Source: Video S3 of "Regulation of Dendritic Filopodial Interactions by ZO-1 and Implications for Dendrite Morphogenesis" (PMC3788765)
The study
The authors culture neurons from embryonic day 18 rat hippocampus, raise or lower the level of ZO-1 (an F-actin-binding protein best known from tight junctions), and examine dendrites and the fine filopodia that protrude from them, in fixed cells and by time-lapse imaging.

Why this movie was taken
It is the overexpression condition; a separate movie shows a control neuron with EGFP and empty vector. The neuron here was transfected with EGFP and HA-tagged ZO-1. The only signal is EGFP (white on black), used to show the shape of the cell; it does not report where ZO-1 is. Single panel, imaged on a spinning-disc incubator microscope with a 20x lens, one image every 30 min from 5 to 6 days in vitro. The file has 54 frames, so about 26 h if each frame is one time point. No clock or scale bar is visible in the frames supplied.

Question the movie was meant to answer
How do the dendrites and dendritic filopodia of a ZO-1-overexpressing neuron behave over about a day, including any protrusion, retraction, contacts between filopodia and overall shape?

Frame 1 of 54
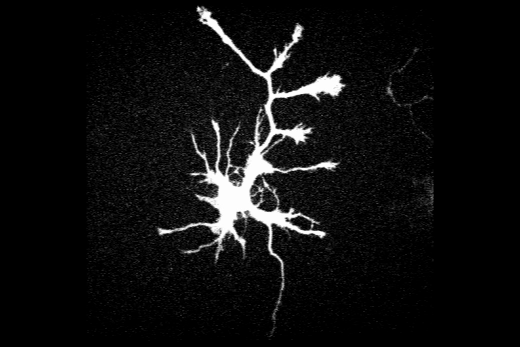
This hippocampal neuron, at about 5 days in culture, is still building its dendritic tree. Normally, microtubules form the core of each dendrite, while actin drives the growth cone at its tip and the filopodia along its sides; filopodia extend and retract within minutes, and a few become stabilised as branches or contacts. ZO-1 can link membrane proteins to F-actin, so extra ZO-1 might change how long protrusions last or whether they hold on to one another. EGFP fills the cell and shows only its shape, and with 30 min between images, many brief filopodial events will be missed.

The neuron is already elaborately polarised. One thick principal dendrite divides into several branches, most ending in broad, spiky, growth-cone-like swellings, which suggests motile tips, though one frame cannot show whether they advance. Shorter processes radiate from the soma, and a long, thin, unbranched one is probably the axon. In the angles between soma and dendrites, fine protrusions meet or cross to form small meshes and loops, and a slender process bridges the principal dendrite and one of its side branches. These may be filopodial contacts between parts of the same cell, but simple overlap is possible, and without the control they cannot be attributed to ZO-1.

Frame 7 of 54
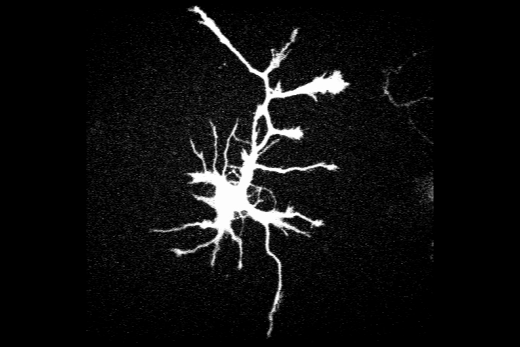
Over about 3 h, the neuron remodels its processes with little net growth. The branch with the largest growth cone advances slightly, while two neighbouring branches lose much of their spread tips. Swellings come and go along the principal dendrite, the short processes and the presumed axon. They are probably growth-cone-like waves of actin-rich cytoplasm, known from other hippocampal neurons, but 30-min sampling cannot follow one reliably.

The fine loops beside the soma change in detail yet are recognisable throughout, apart from being partly masked once by a swelling. That persistence favours held contacts over chance crossings. The slender process alongside the principal dendrite thickens and now appears to rejoin it at a swollen junction, outlining a closed loop. Nearby, a side filopodium spans the gap to a neighbouring process, looks shorter or incomplete, then spans it again, whereas a bridge between the lower dendrite's branches is lost early. Some contacts therefore last and others do not; ZO-1 could stabilise them, but this needs the control.

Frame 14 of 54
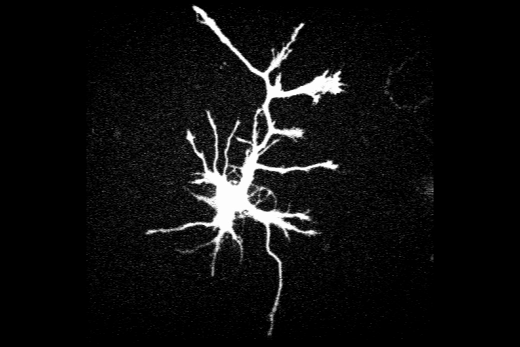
Over the next 3.5 h or so, the neuron keeps its framework while cytoplasm is redistributed among its processes. The largest growth cone reshapes its spikes without advancing, so it is active but stalled; a neighbouring upper branch lengthens slightly. Below the soma, one process thins from a swollen-tipped neurite to a faint strand, while others fill or extend. This probably reflects shifting cytoplasmic supply and local actin assembly rather than overall growth.

The fine loops on both sides of the principal dendrite's base persist, even when the outer arc on one side thickens and thins twice. Cytoplasm can therefore enter these filopodia without breaking the loop, which strengthens the case for held contacts. The swelling where the slender process rejoins the principal dendrite was transient, but the closed outline remains. By contrast, the side filopodium thickens and ends with a gap before its neighbour, and the lower branch tips briefly become linked, then separate. Contact stability thus varies with location; ZO-1's contribution remains untested here.

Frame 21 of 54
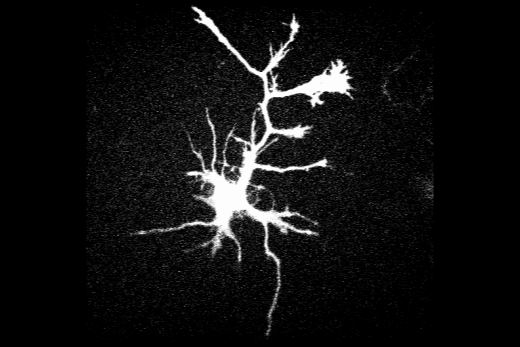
The neuron repeatedly extends and withdraws its processes over about 3.5 h, while its main branching pattern holds. The process on the soma's far side shortens with a swollen tip, extends as a thin strand, then repeats the cycle. A side process off the principal dendrite lengthens within one 30-min step, stays long, then withdraws as its tip swells. Cytoplasm may gather in retracting tips through shifts between actin assembly and contraction; actin waves are another candidate, since in other hippocampal neurons a tip retracts as a wave leaves the soma and extends when the wave arrives (PMC5372798).

The largest growth cone, stalled earlier, spreads and moves forward by roughly a seventh of its branch's length. A short spur beneath it grows into a lasting side branch. Near its far end the presumed axon puts out a faint side twig, seen for about 1 h; its tip lies at the image edge.

The mesh beside the dendrite's base briefly thickens at a central node, then thins, leaving its upper outer arc faint; whether contact is lost there is unclear. The lower branch tips link for at least 30 min, part, link again about 1.5 h later and part once more. The side filopodium again reaches its neighbour. Recurring contact at the same sites suggests local guidance, or simply fixed geometry.

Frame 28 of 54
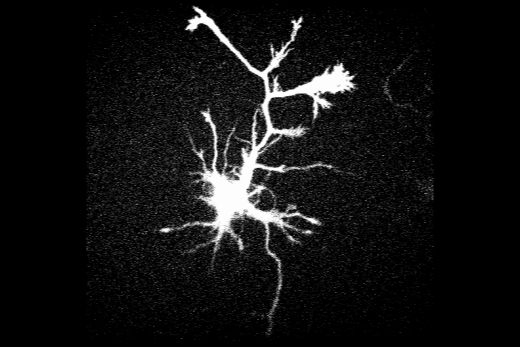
The neuron keeps shifting cytoplasm among its processes, and a swollen or thin tip does not always signal withdrawal or extension. The long side process extends within one 30-min step while still well filled, then thins over the following hours without shortening much. Three neighbouring upper processes swell at their tips at different times, which suggests local waves of actin-rich cytoplasm rather than a cell-wide change. The process on the soma's far side thins, then again ends short and swollen. The upper terminal dendrite widens and forks at its tip. The largest growth cone spreads further with little net advance, and the branch beneath it sends a thin spike toward the side branch below.

Beside the dendrite's base, the outer arc that had faded is distinct again. A straight protrusion rises from this ring, lengthens over about 1.5 h and spans most or all of the gap to the long side process; 30 min later only a faint patch remains beneath that process, while the ring persists. This is probably a first attempt to link the two.

The neuron's lower half has been slipping out of focus while its upper dendrites stay sharp, so the fading of thin links and of the arc near the soma may be optical. The side filopodium's bridge, likewise, is never clearly absent for long. ZO-1's role is still unresolved without the control.

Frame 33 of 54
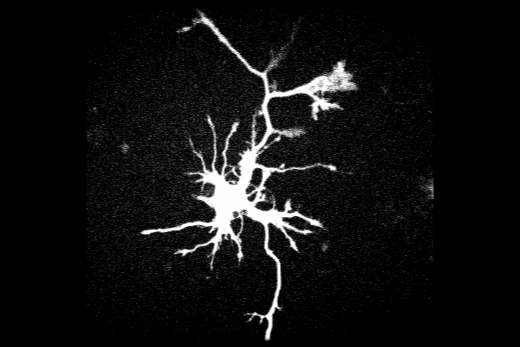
The neuron keeps extending and withdrawing individual tips without growing as a whole. The process on the soma's far side shortens within 30 min, then lengthens steadily over about 2 h, past its starting point. The upper terminal dendrite narrows its broad tip into a thin side arm, while the branch beneath the largest growth cone fans out in the last hour, probably through local actin assembly. The presumed axon shows a transient swelling near its bend.

The sudden fading of several upper branches at the end is a focus shift rather than withdrawal: they blur in place, within one 30-min step, as every process near the soma and along the presumed axon sharpens. Short side branches near the axon's end now stand out. One of them lies where a faint twig had already appeared several times, so it is a recurring or lasting branch rather than a sudden new one, and the axon's apparent thickening is optical too.

A stout bridge now joins the long side process to the mesh by the lower dendrite, along the line of the straight protrusion that spanned this gap about 3 h earlier. The link has probably re-formed or filled, although the change of focus hides when. The ring persists.

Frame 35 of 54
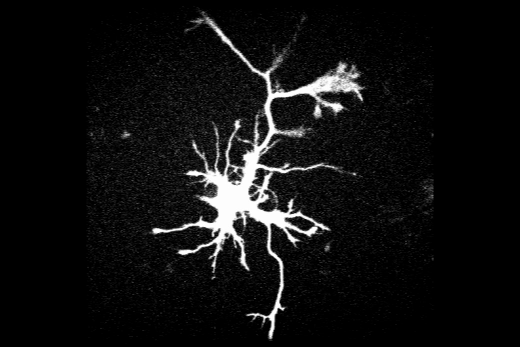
Within this hour, the neuron moves cytoplasm through a contact that stays in place. The stout bridge between the long side process and the mesh by the lower dendrite thins to a faint strand within 30 min, then thickens again. The adjacent ring stays sharp while the bridge thins, which favours emptying and refilling over the focus explanation I offered, though focus could still contribute.

The side filopodium, only a short stub at first, spans to its neighbour within 30 min and remains nearly or fully across half an hour later. A fine arc below the soma does the opposite, losing its lower end to leave a shorter, fainter strand. Contact lifetimes therefore still differ between sites.

The process on the soma's far side shortens behind a swollen tip, while the long side process loses its terminal swelling and fills farther along a faint extension. A bulge at the presumed axon's base appears and is gone within the hour, like the earlier travelling swellings. The largest growth cone adds a curved spike without clear advance.

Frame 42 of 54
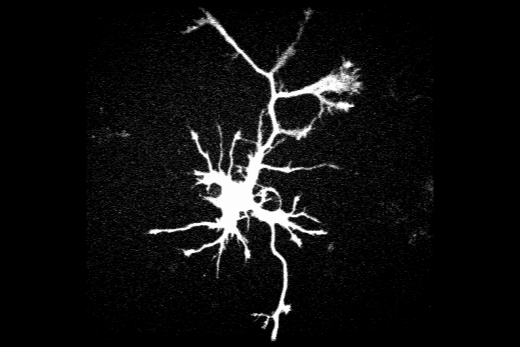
The neuron closes a new, much larger loop between two of its own dendritic branches, and does so repeatedly. The downward-pointing swollen tip beneath the largest growth cone is replaced within 30 min by a thin strand that already spans the gap to the side branch below. The strand breaks or thins below detection for an hour, spans the gap again as a beaded line, fades, and finally becomes thicker and continuous as the side branch fills and extends along it. Probably a retracting tip left an adhering filopodium that later gained cytoplasm, although overlap without adhesion cannot be excluded at this resolution.

Other contacts behave differently. The stout bridge from the long side process thins to a faint strand within about 1 h and cannot be detected at the end, just as the ring beside it thickens. The side filopodium again spans to its neighbour, now as a straight line, and the neighbour bends where they meet, which suggests tension. The lower branch tips link for about an hour, then part.

The neuron also adds twigs while focus is steady: a tuft sprouts along the upper terminal dendrite, a side process on the lower dendrite lengthens, and a spiky tuft spreads near the presumed axon's end. The largest growth cone makes no net advance. Self-contact is recurrent and variably stable; whether ZO-1 promotes it still needs the control.

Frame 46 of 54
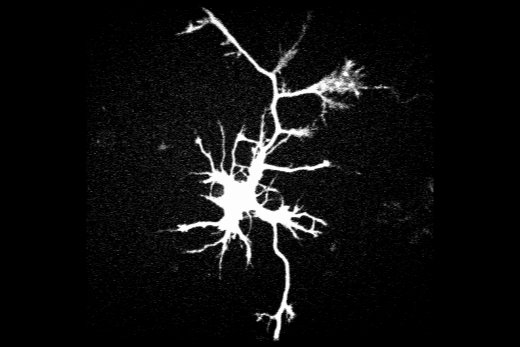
The neuron breaks its newest loop while rebuilding older contacts. The strand closing the large loop thins within 30 min to a forked remnant on the upper branch, with a clear gap half an hour later, while the side branch pulls back to a blunt fan; any adhesion there was brief. By the end, the side branch sends a short beaded strand back toward the remnant. The side filopodium's bridge all but disappears in the first step. Its neighbouring process straightens and lengthens, then over the last hour a stub grows from the dendrite and becomes a stout bridge to that process, which is again kinked where they meet. The kink suggests the link carries tension. In the last step, a cross-bridge joins the lower branches.

A thin strand between the long side process and the mesh is visible again within 30 min and stays throughout. The ring's outer arc comes free at its upper end, rejoins, fades once more and is closed and stout at the end, so this contact can be lost and regained within an hour. A filopodium also closes a small opening on the soma's far side for at least an hour.

The far-side process retracts in the final 30 min, leaving a thin trailing strand, while the long side process fills. The largest growth cone suddenly sends out a long, straight, beaded protrusion that reaches the end of a faint fibre already there, probably from another cell. Site-specific recurrence, rather than permanence, best describes these contacts; ZO-1's part needs the control.

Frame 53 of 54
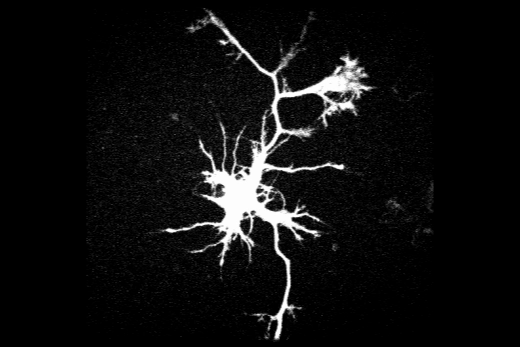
The neuron keeps a stable framework while its tips and fine contacts keep turning over. The side filopodium's bridge is lost within 30 min, returns stout and kinks its neighbour again, then gives way to a thin, straight strand that appears to run on to the next process before fading. That sequence fits a pulling contact that empties before letting go. The lower branches' cross-bridge is gone within 30 min.

The branch beneath the largest growth cone regrows its strand until, about an hour before the end, it meets the side branch and closes the large loop again; 30 min later the loop is open. The growth cone drops its long protrusion within 30 min, fills and encloses small gaps with that branch, without clear advance. The far-side process regrows quickly along its trailing strand, so its earlier retraction had left that path in place.

Midway, cytoplasm floods the mesh on both sides of the dendrite's base, shrinking its holes, and the strand to the long side process vanishes; within 30 min the holes reopen and the strand is back as a stout bridge, which then thins. The ring's outer arc stays joined, and its mesh gains smaller loops. On the soma's far side, the filopodium across the small opening holds for another 3 h, then frays in the last step as a faint, wider rim appears. Long-lived loops thus coexist with brief, recurring links; attributing either to ZO-1 requires the control.

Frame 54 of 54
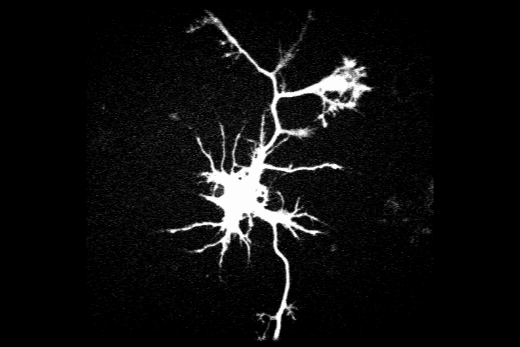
The neuron opens the long-lived ring beside the dendrite's base within this 30-min step. The outer arc still rises from the lower dendrite, but its upper end now stops short of the mesh as a free tip. The inner mesh meanwhile closes up against the soma, leaving one clear hole and tiny ones. Probably the spokes contracted or a veil of actin-rich cytoplasm filled between them, pulling away from the arc; the arc keeps its curve, so it may be held to the substrate. A remaining link too thin to detect is possible.

The loops on the dendrite's other side also shrink to pinholes, so filling near the soma is not confined to one site, though display saturation could exaggerate it. A similar flood of the mesh about 2 h earlier, and a free arc end about 5.5 h earlier, both reversed within 30 min, so this opening may also be temporary. The strand to the long side process is barely detectable. On the far side, the small opening is still closed off, now by an oblique strand with a finer one beside it, while the faint wider rim has gone.

So even the most durable loop here can open, and the cell keeps its overall framework. This one neuron shows prolonged, recurrent self-contact; whether ZO-1 causes it requires the control.

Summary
This hippocampal neuron kept a stable dendritic framework for about 26 h while its tips and fine contacts turned over. Microtubules normally support dendrite shafts, and actin drives their filopodia and growth cones. Here the soma, principal dendrite and major branches stayed in place, while the short processes repeatedly lengthened, swelled and withdrew, often within 30 min. The largest growth cone roughly doubled its spread area and lengthened its branch by about a third, mostly between 6.5 and 15 h. Fine protrusions formed loops beside the soma from the start. The ring at the dendrite's base remained recognisable throughout, although its outer arc came free near 21 h, rejoined within 30 min, and came free again in the last step. Other links were brief or recurrent. A protrusion first spanned the gap between ring and long side process at about 13 h; the link was stout at 16 h, emptied and refilled, thinned, dropped out for single frames and returned. A large loop between two branches closed at 17.5 h, repeatedly opened and closed until 20.5 h, and closed again at 25 h. New twigs grew on the upper terminal dendrite from about 19 h. The lower half of the cell drifted out of focus from about 9 h until a refocus at 16 h, which blurred the upper branches instead; faint structures cannot be compared across that step.

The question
Partly answered. The ZO-1-overexpressing neuron keeps its overall shape, protrudes and retracts its tips, and forms filopodial contacts with itself that range from about 30 min to many hours. Frames 1, 21, 33 and 46 show the persistent ring, frames 43–44 its opening and closing, and frame 54 its last opening. Frames 27 and 33–43 show the bridge to the side process; frames 36, 39, 42 and 51 show the large loop closed; frames 46–53 show a side filopodium's bridge forming and failing repeatedly. In the control movie, an EGFP and empty-vector neuron also keeps a small loop beside its soma for at least 10 h and repeatedly links neighbouring branches, so self-contact, even when long-lived, is not peculiar to extra ZO-1. The control looks different in shape: fewer fine meshes around the soma, and dendrites that grow past the image edge within the day. One cell per condition, seen every 30 min at 20x, cannot show whether ZO-1 causes these differences, and cannot prove adhesion.

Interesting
1. A filopodial bridge kinks the process it reaches (frames 42, 46 and 48), and the process straightens each time the link fails (43–45, 47 and 49). This suggests that the contact adheres and carries tension. I am fairly confident of the kink, moderately of tension. Laser-cut the bridge and measure recoil, with and without myosin II inhibition.

2. The far-side process retracts behind a swollen tip and regrows along its thin trailing strand (frames 45–47). A retained, adherent strand might guide regrowth. Confidence is moderate. Image actin, microtubules and membrane every few seconds to minutes, and vary substrate adhesion.

3. The presumed axon branches again and again at nearly the same places near its far end: spurs come and go in frames 6–10, a faint twig recurs from about 9 h (frames 18–20, 22, 30–32), and the same site carries a clear branch from frame 33, with a spiky tuft opposite until the end. Its sudden clarity and thicker shaft at 16 h come from the refocus. Fixed branching hot spots might mark local actin assembly or adhesion. Confidence in recurrence is fairly high, in mechanism low; axon identity is unproven. Take z-stacks, stain for ankyrin-G and MAP2, and compare branch sites with control neurons.

